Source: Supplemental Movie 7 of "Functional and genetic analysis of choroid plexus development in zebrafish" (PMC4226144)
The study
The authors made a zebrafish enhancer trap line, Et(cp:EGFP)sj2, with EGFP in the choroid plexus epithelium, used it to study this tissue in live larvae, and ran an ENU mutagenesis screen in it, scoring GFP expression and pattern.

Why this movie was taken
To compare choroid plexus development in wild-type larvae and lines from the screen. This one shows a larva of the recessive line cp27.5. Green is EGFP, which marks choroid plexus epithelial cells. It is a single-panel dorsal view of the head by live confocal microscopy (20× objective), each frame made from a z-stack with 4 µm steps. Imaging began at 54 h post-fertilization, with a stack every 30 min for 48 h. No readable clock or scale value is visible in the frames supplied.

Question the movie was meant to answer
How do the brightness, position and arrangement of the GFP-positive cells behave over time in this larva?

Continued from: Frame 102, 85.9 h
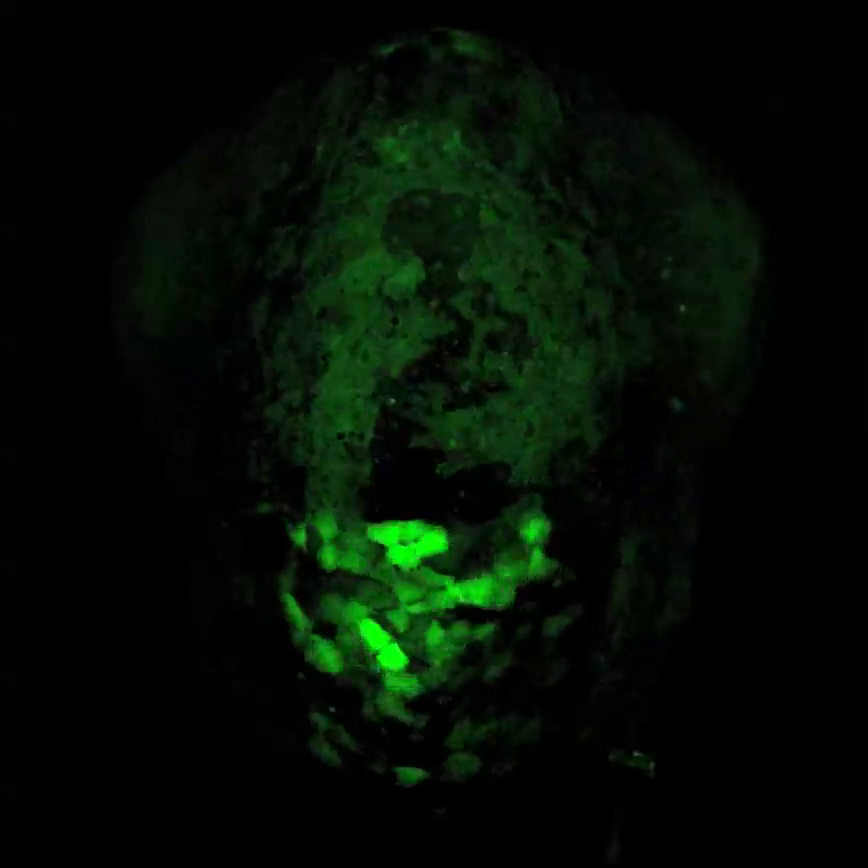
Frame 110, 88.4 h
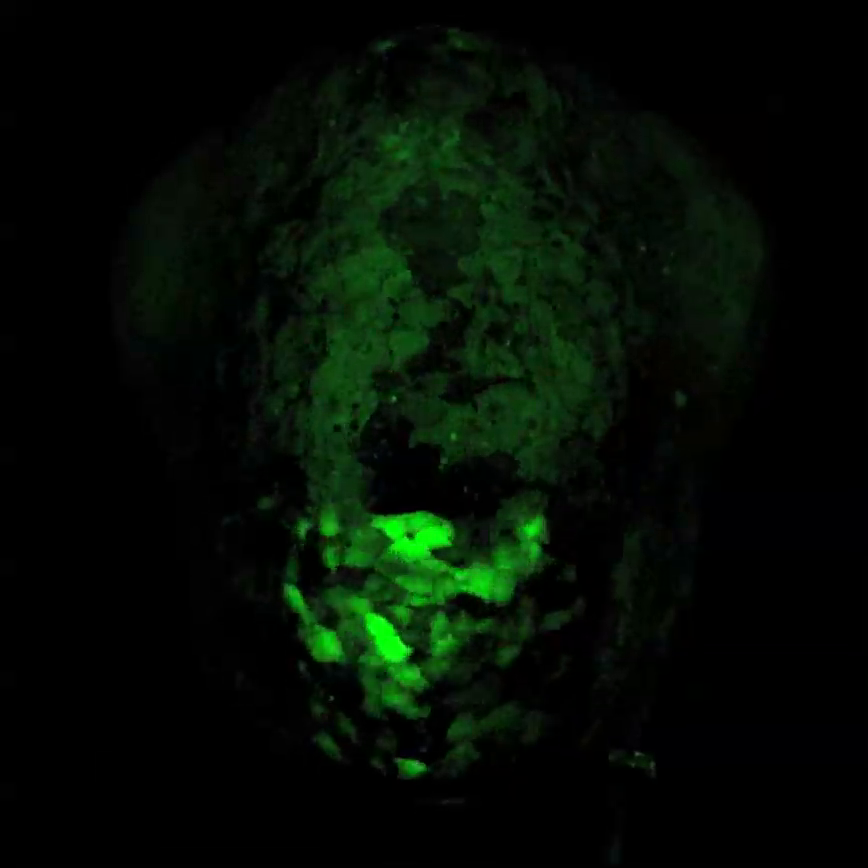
The hindbrain roof cells spread back into broader contact, rejoining the two sides without narrowing the labelled field. From about 86.8 h the opposite band loses its beaded outline and becomes plumper, and by 87.5 h the weaker cells beneath the front group form a fuller bridge to it. This is the same knitting seen at 83.4 h and undone by 85.9 h, so it probably reflects cells repeatedly flattening and rounding within a connected sheet, through roof tension or contractility, rather than stepwise assembly. Changing depth could add to it.

The front group keeps a small dark notch among its three cells, darkest at 86.5-87.5 h and smaller but still open at 88.4 h. In the rear pair, the border fades early and the two cells again resemble one spindle, while the dim cells behind them become a broader patch by 88.4 h.

All groups shift slightly forward together, and labelled cells on the two flanks end almost as far apart as they began, so head movement rather than convergence explains the shift. Strong EGFP persists; midline compaction still does not appear.

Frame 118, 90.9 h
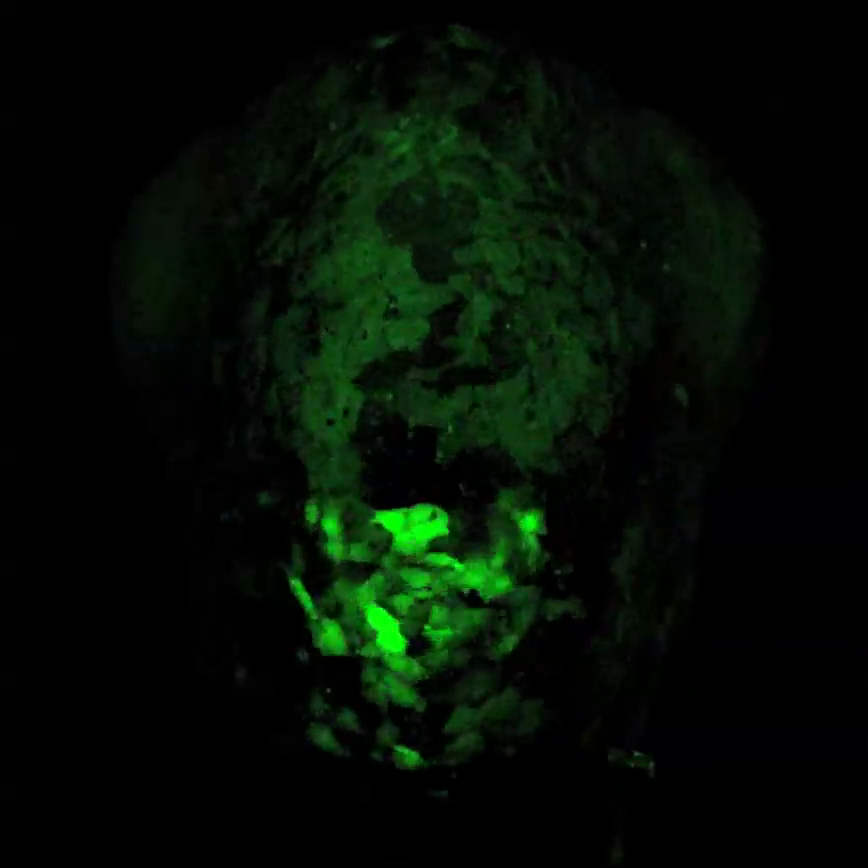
The hindbrain roof cells slim and stretch again, so the broad contact of 88.4 h loosens without becoming a midline plexus. By 89.4 h the opposite band's inner end has drawn into a narrow strip pointing at the front group, and the weaker bridging cells thin into crosswise slivers. A dark line then separates that bridge from the front group by 90.9 h. On the outer edge, the cell that was already a rod along the head by about 86 h keeps that shape. This curved pattern resembles that at 63.8 h, consistent with recurring roof stretch, from ventricle pressure or contractility, though changing depth could contribute.

The front group's notch fades by 89.4 h; afterwards one cell rounds up at its forward edge. The rear pair stays a bright spindle, while a small cell medial to it becomes more distinct from 89.7 h.

The groups again move slightly forward together. The rod also shifts a little inward while its counterpart on the opposite flank holds, so the flanks are about 3% closer together than at 88.4 h. That is too small to call convergence alone, but it is the first narrowing after more than ten hours of constant spacing.

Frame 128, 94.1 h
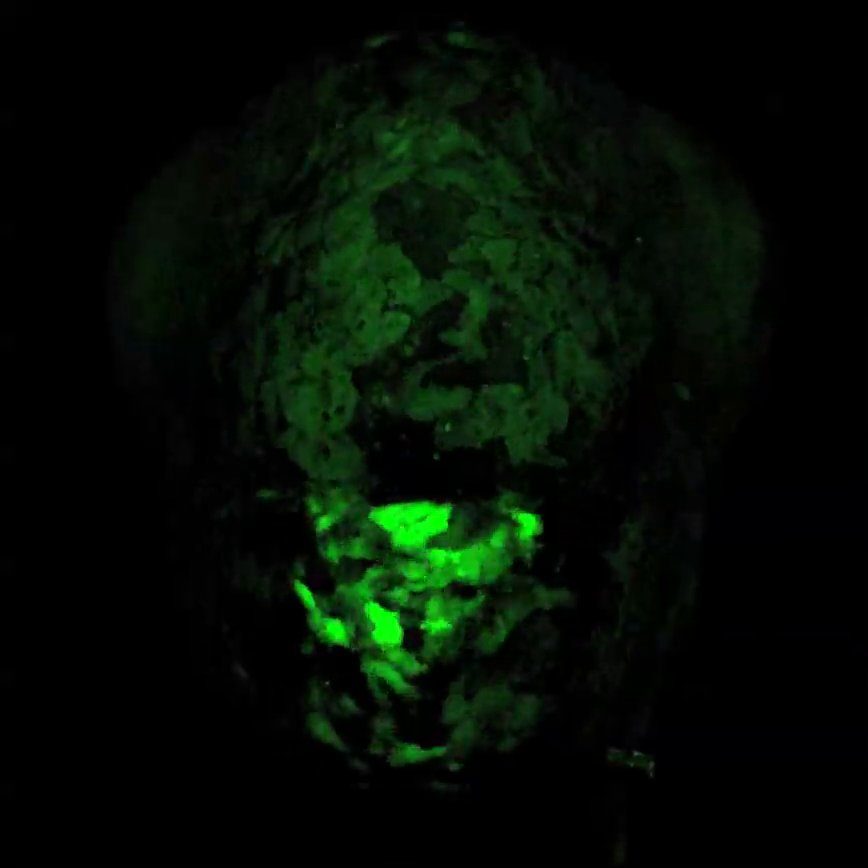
The hindbrain roof cells regain broad contact across the front of the labelled field, reversing the slimming seen at 90.9 h, and the field now narrows slightly, though it still does not form a compact midline plexus. From 92.5 h the opposite band thickens, and by 93.5 h it meets the underside of the front group, closing the dark line there. Its brightest part also shifts by about a cell width toward the midline, through movement or through brightening of the inner cells. The front group spreads into a wide wedge with a straight forward edge, as the plexus also has in one wild-type larva, so the edge may simply be where the roof meets the tissue ahead. A dark spot within the wedge sharpens at 91.9 h and is faint by 92.5 h; pigment or cell overlap could explain it.

Farther back, the rear pair shortens from a spindle into a plumper body, while cells behind it draw into oblique strips and the rearmost cell stretches crosswise. These opposite changes suggest local tension or contractility rather than uniform roof stretch, though depth may contribute.

The strong groups barely move forward, so the narrowing is easier to read: the rod-shaped cell on one flank comes about 3% closer to the bright cells of the other flank, while the head itself does not narrow. This is weak evidence of medial convergence, beginning late.

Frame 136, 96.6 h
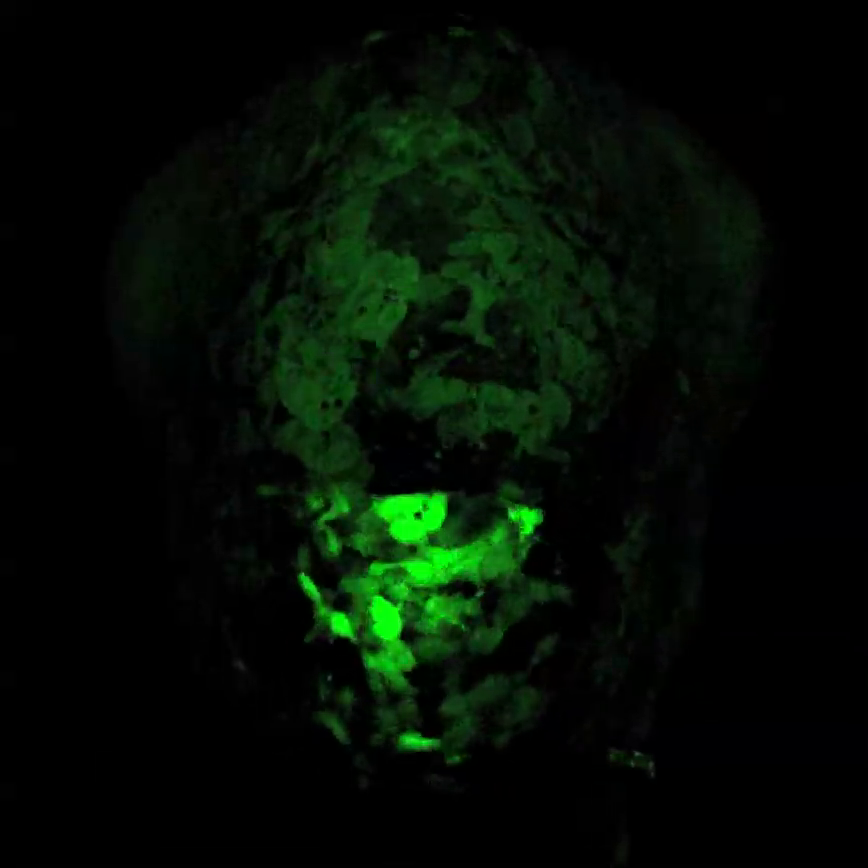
The hindbrain roof cells bring strong reporter signal to the midline behind the front group, the clearest medial gain so far, without forming a compact plexus. The opposite band's inner end brightens and lengthens into a tapered strip beneath the front group by 96.3-96.6 h, reaching farther across while its outer end stays put. This fits extension or reporter accumulation in cells already there better than migration. Meanwhile the front group's underside rounds up, so a dim space reopens between the two.

Farther back, the rear pair smooths into a single oval, and the oblique cells behind it gather into a plumper, brighter cluster. The rearmost cell shortens and brightens, as expected if its EGFP is packed into a thicker cell. The small medial cell instead becomes a dimmer, ragged patch, perhaps flattened or lying deeper.

The dark spot in the front group deepens steadily from 94.4 h, starting along a thin seam between its cells. Gaps along a cell border could explain it; similar dots in weakly labelled midbrain patches make overlying pigment plausible too. The small forward shift is shared and so says nothing about convergence, but the flanks keep edging together, by about 1% here.

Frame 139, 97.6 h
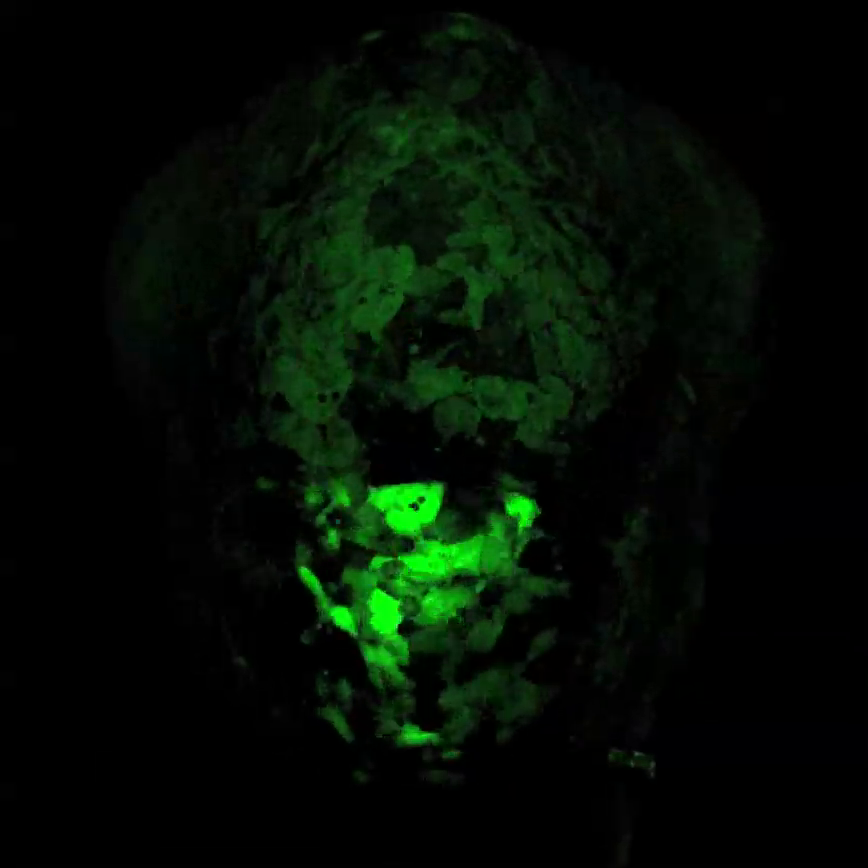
The hindbrain roof cells thicken and smooth their outlines, while the labelled field stays broad and uncondensed. By 97.6 h the opposite band becomes a fuller strip just beneath the front group; its thin inner tip does not advance, so the reach I noted at 96.6 h has stalled. The ragged cell medial to the rear pair also becomes plumper, and the cell at the band's far outer end gathers into a compact body. Relaxed stretch or local contraction could thicken these cells, though depth may contribute. The rear pair turns more angular with no visible boundary.

The front group's dark spot resolves into a few small dots that move with it. Pigment remains possible, but vacuoles inside a cell would also explain this, so overlying pigment is less secure than I suggested.

Most of the change comes after 97.3 h, with a small forward shift that the weakly labelled midbrain patches share. Head movement therefore explains it better than convergence. Strong EGFP persists.

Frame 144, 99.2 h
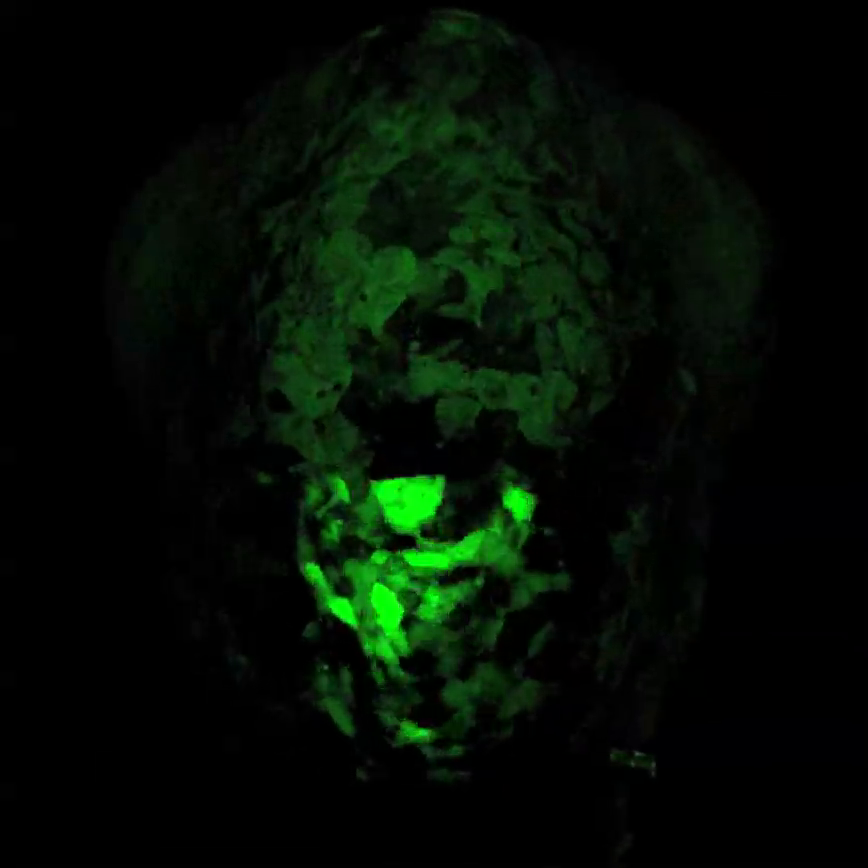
The hindbrain roof cells slim again, so the thickening at 97.6 h was another passing shape, yet the field as a whole continues to narrow. The opposite band narrows from about 98.5 h and is a thin, bright strip by 99.2 h, with dark spaces opening in front of and behind it. The rear pair tapers into a pointed spindle by 98.5 h, and the cells at the outer edge form a longer line along the head. Roof tension from ventricle pressure or contractility could stretch the cells this way, although changing depth may contribute.

The front group keeps its wedge shape while its dark dots reduce to one by 98.2 h and disappear by 98.5 h. Vacuoles fusing or closing would fit, but dots in the weakly labelled midbrain patches also fade, so moving pigment or altered depth remains possible.

A small forward shift by 99.2 h is shared by all groups. Within it, the rod-shaped cell on one flank and the compact bright cell on the other come about 4% closer, making roughly 12% since 88.4 h while the head keeps its width. That supports slow medial convergence from both flanks, although a change in the depth or curvature of the roof could contribute.

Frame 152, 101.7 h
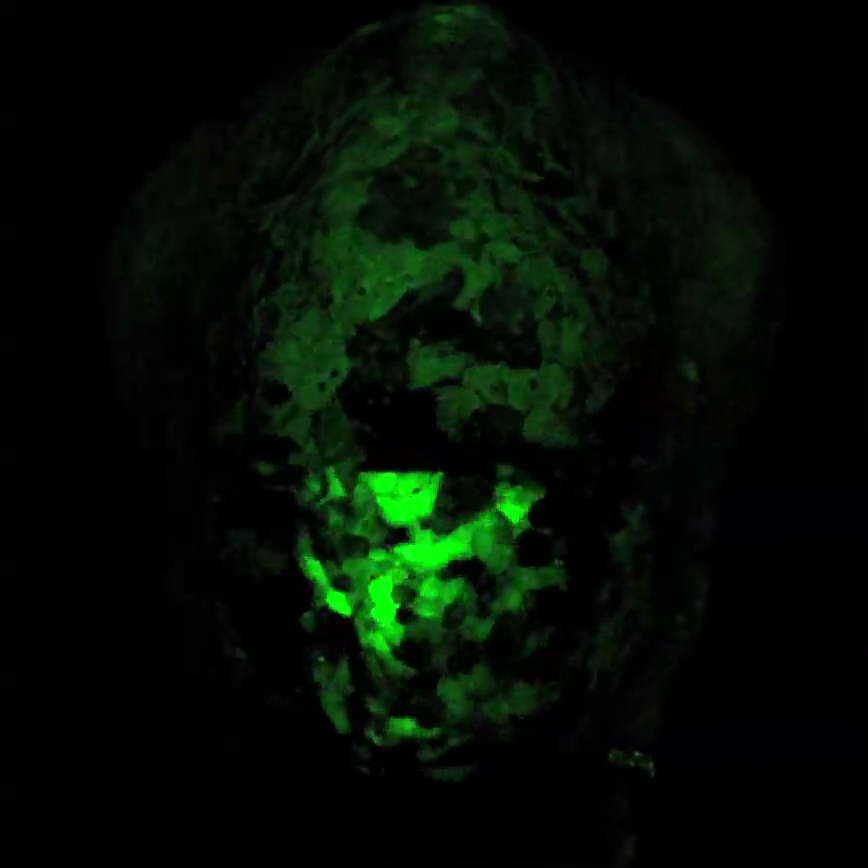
The hindbrain roof cells thicken back into contact near the end of the 48 h, without making a compact midline plexus. The opposite band stays slim until about 100.4 h, then becomes a fuller, brighter strip by 101.7 h, with only a dim bridge to the front group. Its inner tip does not clearly advance, so the cells probably relax or contract in place, though depth could contribute. At its outer end, the compact cell spreads and turns ragged.

In the rear pair, the spindle blunts from about 100.1 h and becomes indented by 101.7 h beside a round dark space that sharpens from 100.7 h. An unlabelled cell, vacuole or pigment could explain it. The front group's dark dots return from about 100.7 h, so their earlier disappearance was not lasting closure.

The groups move slightly forward, and the flanks edge slightly closer. Strong, sustained EGFP with a broad, gapped arrangement suggests that this larva's problem lies more in assembly than expression. One wild-type larva was a compact midline cluster by about 72 h and the other a dense, nearly gap-free sheet before 95 h, so at this age the arrangement here is outside what those two show.

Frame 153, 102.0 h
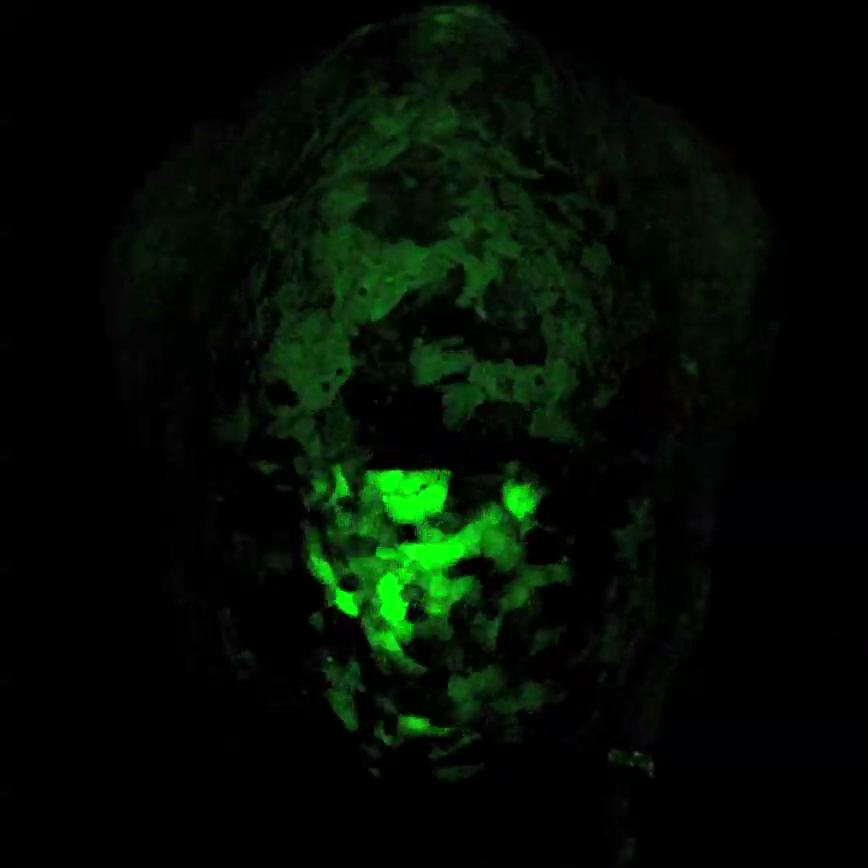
The hindbrain roof cells end the 48 h still bright and still spread across the roof, with no compact midline plexus. The last step is small. The ragged cell at the opposite band's outer end draws back into a rounded, compact body, another reversible shape change that local contraction or altered depth could explain. The bridge beneath the front group thins, leaving a clearer dark space. In the front group, the dark dots now lie along a thin seam between the forward cells and the rear one, so gaps along a cell border become a plausible alternative to vacuoles or pigment. The rear pair stays indented beside its dark space.

The groups shift slightly sideways together, and the midbrain patches shift with them, so this is head movement rather than convergence.

Overall, hindbrain cells keep or gain strong EGFP while repeatedly reshaping. Labelled cells on the two flanks have come about 15% closer since 88.4 h, so the roof is converging slowly and late. Wild-type larvae of this study assemble a gap-free plexus well before this, which points to impaired or delayed assembly rather than lost reporter expression in the hindbrain. In the forebrain no bright diencephalic plexus has appeared. One larva cannot say whether assembly would still complete.

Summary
The choroid plexus epithelium develops from the thin ventricle roof and later secretes cerebrospinal fluid. In normal larvae, roof cells gather at the dorsal midline into a compact hindbrain plexus (PMC2528000). In this cp27.5 larva, a few separate hindbrain cells express EGFP strongly at 54 h, one pair already close to the midline. By 71.7 h the field is brighter, with weaker neighbours visible between the strong cells, consistent with continued enhancer activity and accumulation of stable EGFP. By 83.4 h labelled cells bridge the two sides. Cells then repeatedly stretch and thicken, probably through roof tension or contractility, although depth and head posture contribute.

Medial change comes late. Labelled cells on the two flanks keep a constant distance from 77 to 88 h, then come about 15% closer by 102 h while the head keeps its width. By 96.6 h the lateral band's bright inner end lies at the midline beneath the front group. The field is still gapped at 102 h. The forebrain patch, probably pineal, fades slowly after 77 h, and no bright diencephalic plexus appears in front of it.

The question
Brightness: labelled signal in the hindbrain rises at least fourfold over the 48 h, and more cells become strong; the brightest reach the top of the display range from about 77 h, so their later gains and internal borders are hidden. Position: the front and rear groups keep nearly constant spacing while the hindbrain moves tailward until about 73 h and then forward. A wild-type larva moves its plexus forward relative to the forebrain by a similar fraction of head width, so this is probably normal head reshaping rather than migration. Arrangement: one wild-type larva condenses to about half its starting width by 68-72 h, and another goes from scattered, crosswise-stretched cells at 65 h to a dense sheet before 95 h. This larva passes through the same early scatter but remains open and irregular at 102 h. Expression in the hindbrain is therefore robust and assembly incomplete or late; one larva cannot separate a permanent defect from strong delay. The straight forward edge of the front group also occurs in a wild-type plexus, so it probably marks a tissue border, though clipping by the imaged volume is not excluded.

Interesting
1. The diencephalic plexus is not seen, although it is bright by about 72 h in both wild-type larvae. The cells may be absent, fail to switch on the reporter, or lie outside the imaged depth. Confidence is high that no bright spot appears, low for the cause. Test with a second epithelial marker and deeper stacks in mutants and siblings.

2. Convergence is late and comes from both flanks: the flank cells approach by about 15% between 88.4 and 102 h, and the lateral band's signal reaches the midline by 96.6 h. Confidence is moderate for the narrowing and low for migration, since inner cells may simply brighten and the roof may curve. Test by photoconverting single cells and tracking them in 3D beside wild type.

3. Expression is uneven: strong cells adjoin weak ones throughout (54.0-102.0 h), in contrast to the more evenly bright wild-type plexus at late stages. Staggered differentiation, too few roof cells or variegated enhancer activity could explain this. Test with egfp RNA in situ and a nuclear label to count cells.

4. Hindbrain cells reversibly stretch and thicken over hours (83.4-99.2 h), perhaps responding to ventricle pressure or actomyosin contraction. Confidence is moderate for the shape changes, low for the mechanism. Test with a membrane reporter and finer z-steps, measuring ventricle volume while draining fluid or inhibiting myosin.

